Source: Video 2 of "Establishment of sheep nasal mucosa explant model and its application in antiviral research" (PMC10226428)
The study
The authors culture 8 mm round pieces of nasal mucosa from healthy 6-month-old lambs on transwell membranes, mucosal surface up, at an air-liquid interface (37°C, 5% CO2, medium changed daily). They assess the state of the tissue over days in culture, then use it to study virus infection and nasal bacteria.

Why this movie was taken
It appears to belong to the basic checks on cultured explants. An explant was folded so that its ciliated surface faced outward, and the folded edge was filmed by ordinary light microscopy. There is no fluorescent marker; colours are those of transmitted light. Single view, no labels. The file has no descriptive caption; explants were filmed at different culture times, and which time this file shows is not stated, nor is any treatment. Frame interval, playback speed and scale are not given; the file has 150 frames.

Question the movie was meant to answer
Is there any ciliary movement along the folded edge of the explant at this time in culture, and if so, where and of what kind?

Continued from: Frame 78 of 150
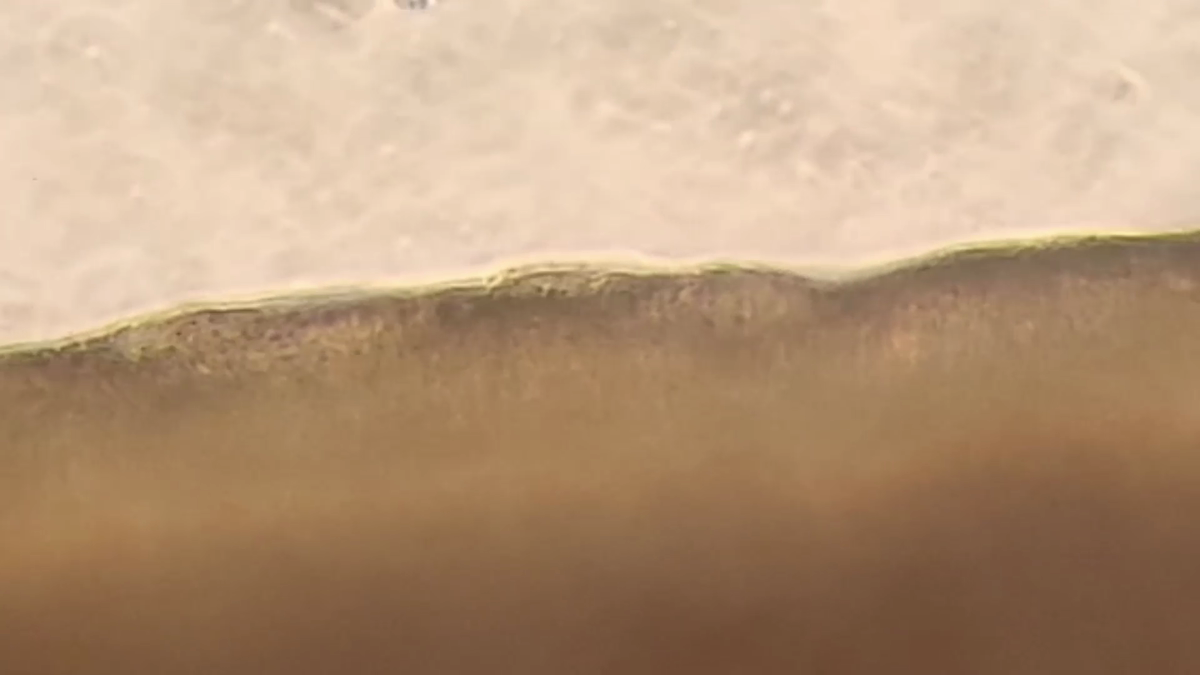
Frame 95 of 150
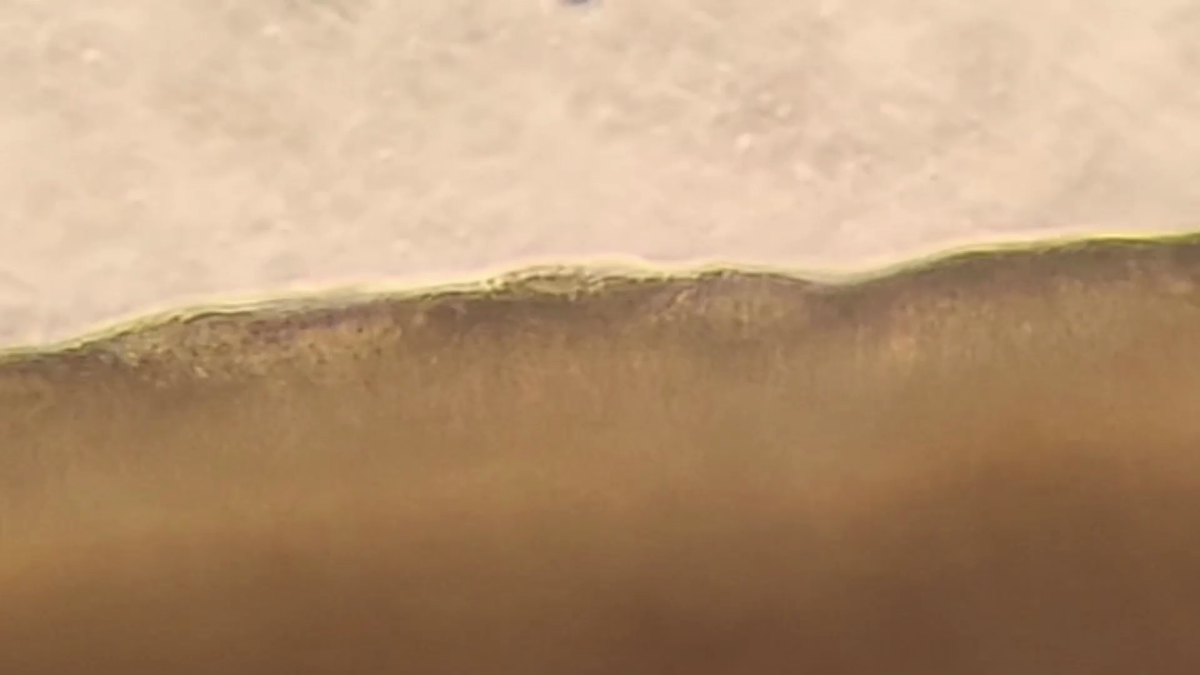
Cilia are beating in phase-shifted order along the epithelium here. In the notch of the shoulder, dark dots appear, move and vanish every few frames, and on the slope, shoulder and far fold the crests run steadily from point to point against the current. The fold outline stays intact meanwhile, and the slight shared creep of tissue and background is far slower than the crests.

The current persists without reversal. The middle-distance fragment is lost from view beyond the dip early in this interval; in its last steps the refractile body, barely in view and much farther out, keeps up at very roughly four-fifths of its pace or a little more. A new, faint fragment now appears close to the epithelium between the shoulder and the dip. It moves the usual way and lifts gradually off the surface, and the refractile body covers only about three-quarters of its distance. The inner fluid is again the faster, as pumping from the surface predicts, though depth is unknown.

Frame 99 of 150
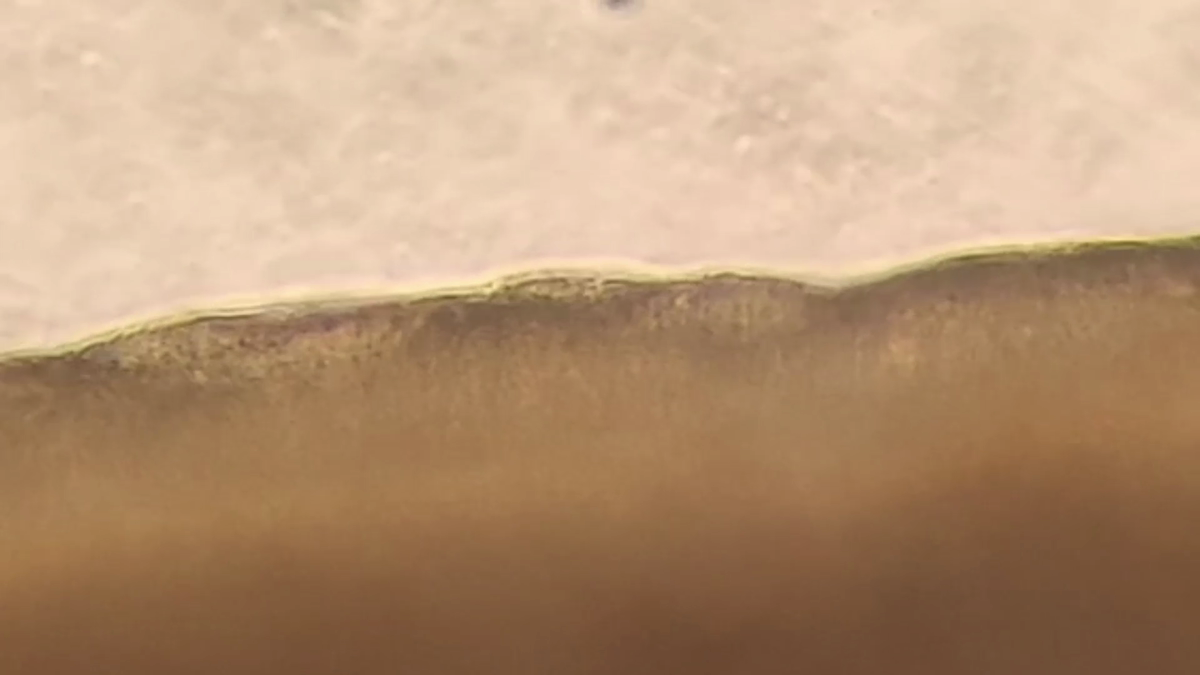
The fluid beyond the epithelium keeps flowing the same way, past the shoulder toward the dip, while the mucosa holds its folds and lining. The refractile body is the clearest tracer. It covers a short distance, almost pausing midway before going on. A brief stall in the current could do this, but irregular frame timing, which I suspected earlier, is simpler. It comes slightly further into view, mostly because the whole scene shifts a little, so it is not clearly sinking toward the surface. The faint fragment nearer the epithelium also moves on toward the dip and outpaces it.

The fringe stays active. On the slope and at the shoulder its specks again tend to step against the current, as in the previous interval. On the fold beyond the dip, its dark line breaks into short steps, partly rejoins and breaks again within one limited stretch. Beating cilia tugging a thin mucus layer would produce this, although activity there is weaker than on the slope and five frames are too few to judge it alone.

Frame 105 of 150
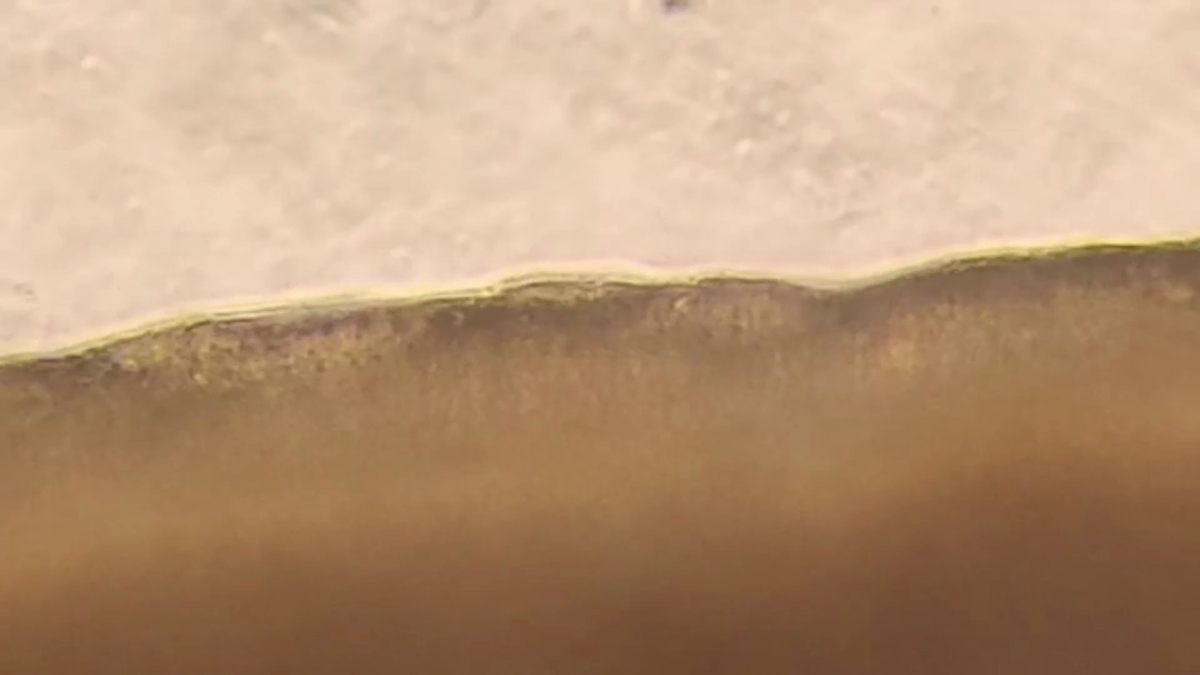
The current above the epithelium continues past the shoulder toward the dip, carrying the refractile body in uneven steps: almost stalled, then a larger advance, then slow again. A tiny dark speck that becomes visible farther along, about as far out, covers nearly the same distance with a similar late slowdown. This supports irregular frame timing over a pulsed current, and shows a broad, even flow at that distance from the tissue.

The fluid nearer the epithelium is again quicker. A faint, irregular fragment, probably mucus or cell debris, enters over the foot of the slope; too little of its path is visible to compare speeds. The other faint fragment has now crossed the dip, lifting off the surface as it goes, and the refractile body covers about four-fifths of its distance.

On the slope before the shoulder, fringe crests keep running against the current, and on the fold beyond the dip the dark line alternates between broken and smoother while the cell-sized patches beneath stay in place. Both suit cilia stirring the surface layer, with single strokes still unresolved.

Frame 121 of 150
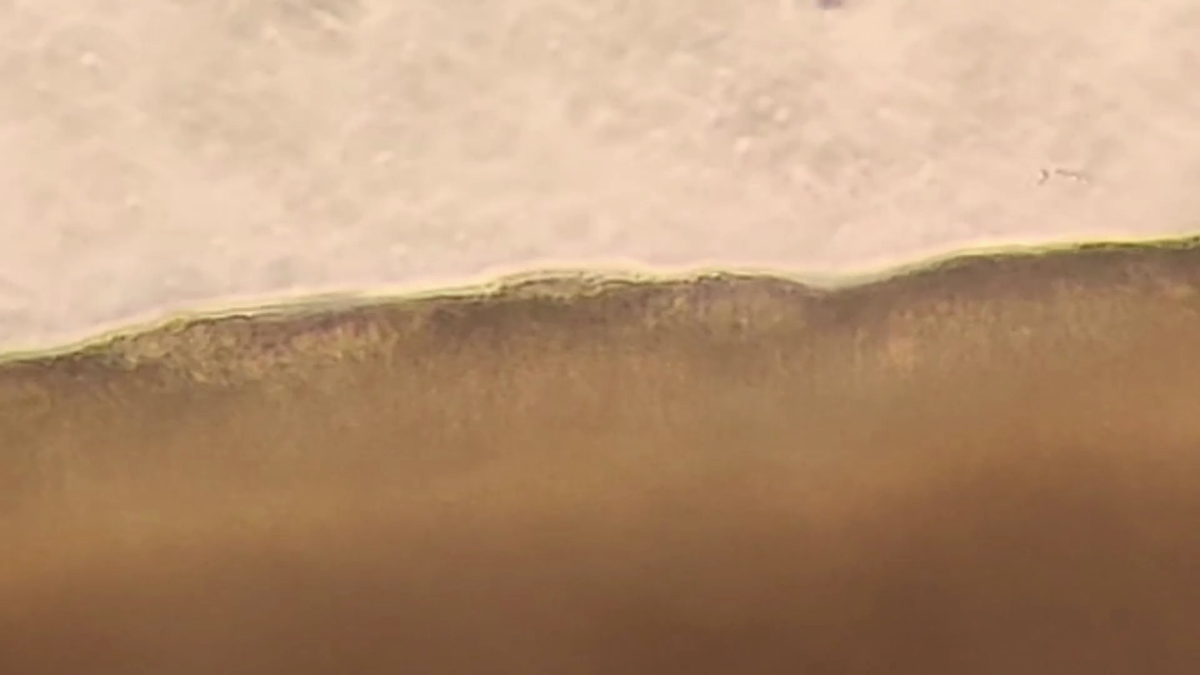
The fluid nearer the epithelium moves faster than the fluid farther out, as it would if cilia were driving it. The irregular, elongated fragment beyond the dip, probably mucus or cell debris, sharpens as it passes over the rising fold and travels in the usual direction, keeping roughly parallel to the surface. The refractile body, several times farther from the tissue, covers about four-fifths of that distance in the same frames. The faint fragment over the foot of the slope moves at nearly the elongated one's pace until it becomes indistinct, so two inner tracers over different stretches agree. Their depths remain unknown.

The mucosa keeps its form. The small patch at the foot of the slope again varies between pale and dark, and along that slope the crests in the fringe still run from point to point against the current. The shoulder flickers as well, but its direction is less clear in this interval. Beating cilia on the slope explain both the flicker and the flow; individual strokes are too small to follow.

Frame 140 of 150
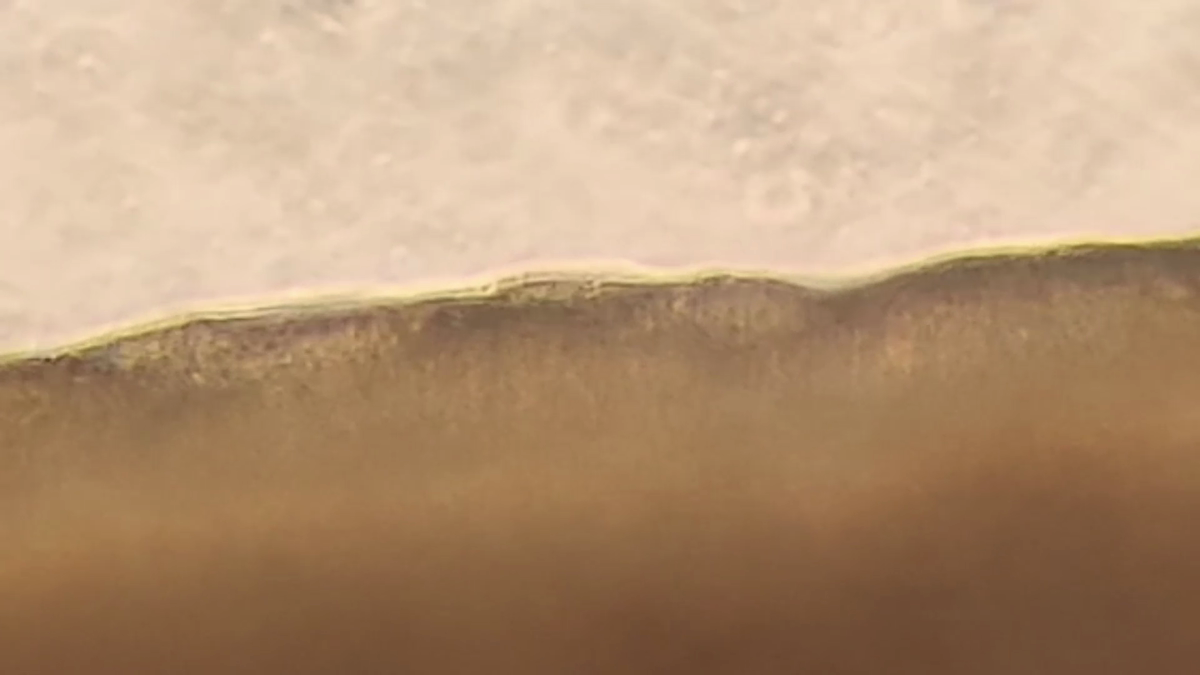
The fluid nearer the epithelium again mostly outruns the fluid farther out, which fits pumping from the ciliated surface. The elongated fragment moves on over the far fold, fades and is soon lost near the edge of the view; until then, the refractile body covers about three-quarters of its distance. Later, a faint ring-like body, probably an out-of-focus cell or mucus droplet, drifts the usual way before the dip. It seems slower than the elongated fragment although it lies about as close to the tissue, so depth as well as distance must affect these speeds.

The ciliated surface is clearly active. On the slope, the shoulder, the low rise after it and the far end of the fold, crests pass along the fringe against the current, whereas the dip itself shows no consistent direction. At the foot of the slope the small patch turns from dark to pale and mostly stays pale; that lasting brightening suits a focus or exposure change, unlike the quick flicker around it. The mucosa stays intact, and single cilia are not resolved.

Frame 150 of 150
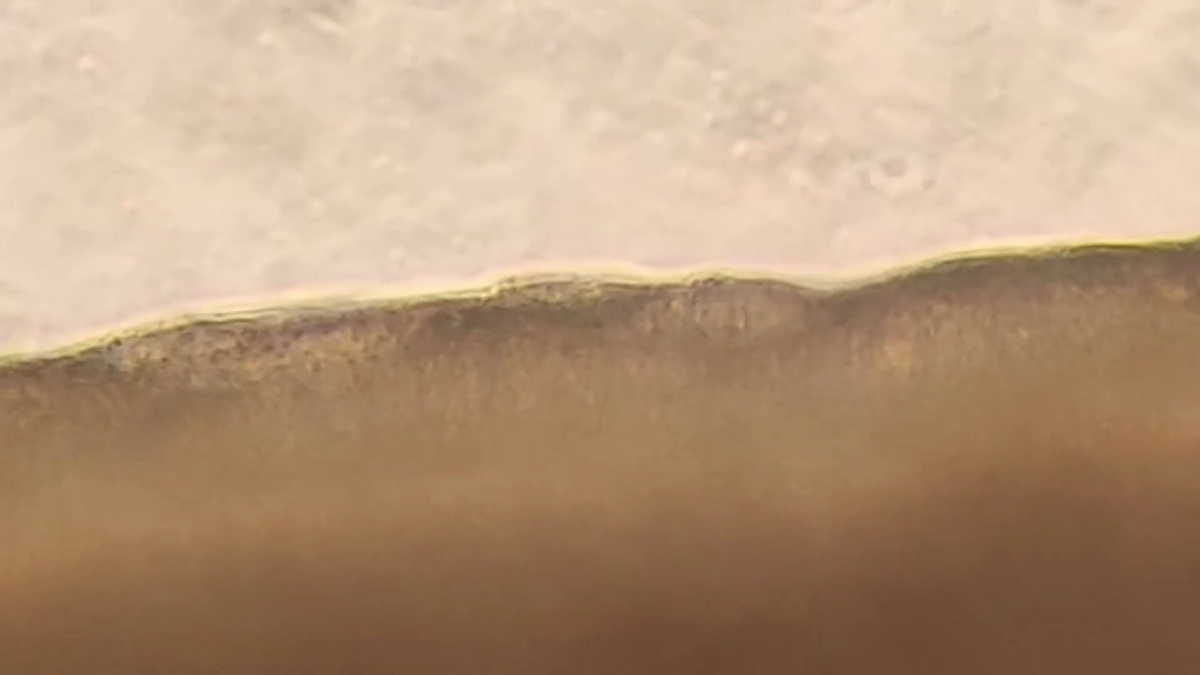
The fluid over the mucosa is still being carried the same way at the end of the movie. The ring-like body, now clear enough to follow, passes over the dip and onto the far fold, easing slightly outward, while tissue and background barely shift. It alternates between a ring and a compact, dark-centred form, so it is probably a tumbling cell or mucus droplet.

The cilia are still beating too. At the shoulder a dark dot flicks in and out of the notch, and there and toward the far end of the fold crests run against the current.

Over the whole movie the fringe flickers with a loose rhythm of about five to seven frames on the slope, the shoulder and the rise after it. If the file runs near thirty frames a second, that is roughly 4–6 beats a second. The crests are spaced about half the refractile body's width apart and move at about a third of the nearest tracer's pace. Opposite travel of waves and fluid indicates antiplectic metachronal beating. Activity is weak on the straight stretch before the shoulder and not detectable in the dip. The frame rate is unknown, and the stroke itself is not resolved.

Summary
In nasal mucosa, motile cilia on columnar cells normally beat in coordination, driving fluid and mucus one way to clear trapped microbes. Here the folded lamb explant kept a continuous lining from frame 1 to 150, with no visible contraction, gap or shed sheet of cells. Its fringe flickered throughout on the slope before the shoulder, on the shoulder and on the low rise after it, more weakly on the far fold. The flicker was organised into short-lived crests that ran along the surface away from the dip. Fluid outside carried suspended bodies the opposite way, past the shoulder and the dip, and no tracer reversed. A small fragment travelled beside the fringe over the shoulder, dip and far fold around frames 12–59. A middle-distance fragment (to about frame 83) and a refractile body farther out (frames 33–140) followed. A faint, later elongated fragment rose off the surface beyond the shoulder and crossed the far fold (frames 83–130), and a ring-like body was still advancing at frame 150. Tissue and background shifted together only slightly. Individual cilia and strokes were not resolved, and real durations and speeds are unknown.

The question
Yes, ciliary movement is very probably present. The best direct evidence is the fringe: its flicker repeats loosely every five to seven frames, a rhythm absent from deeper tissue and from the fluid, and its crests travel in one direction across most intervals. Refocusing, lighting or compression would not give this. It is strongest on the slope, shoulder and rise, weaker on the far fold and the straight stretch before the shoulder, and not detectable in the dip, where contrast is also low. The kind is metachronal beating with waves running against the transport (antiplectic), at about a third of the nearest tracer's pace. If the file runs near 30 frames a second, the rate is roughly 4–6 Hz, below the 10–15 Hz reported for several species including sheep trachea (PMC8827335). Unknown frame rate and irregular frame timing make this number, and through undersampling possibly the wave direction, provisional. Flow that is faster near the tissue supports pumping, but drift in the dish may contribute.

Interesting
1. Waves ran opposite to the fluid. This matches the classic picture from immersed samples, whereas sheep trachea under an air-exposed mucus layer showed waves running with transport (PMC8827335). Losing the air–mucus layer when the piece is folded in fluid may matter. Confidence is moderate. Film the same explant at high speed before and after immersion.

2. Inner tracers outran outer ones: relative to the fringe fragment, the middle fragment moved at about four-fifths to nine-tenths and the refractile body at about seven-tenths to three-quarters. The epithelium probably drives a current that weakens with distance. Confidence is moderate, because depths are unknown and the ring-like body was slower than its position predicts. Track beads at known depths and compare with a dynein-inhibited or fixed explant.

3. Activity was patchy, perhaps reflecting uneven ciliation, or merely which parts of the edge lay in focus. Confidence is low. Map beat frequency by high-speed imaging, then stain acetylated tubulin on the same edge; virus access could differ between active and quiet stretches.

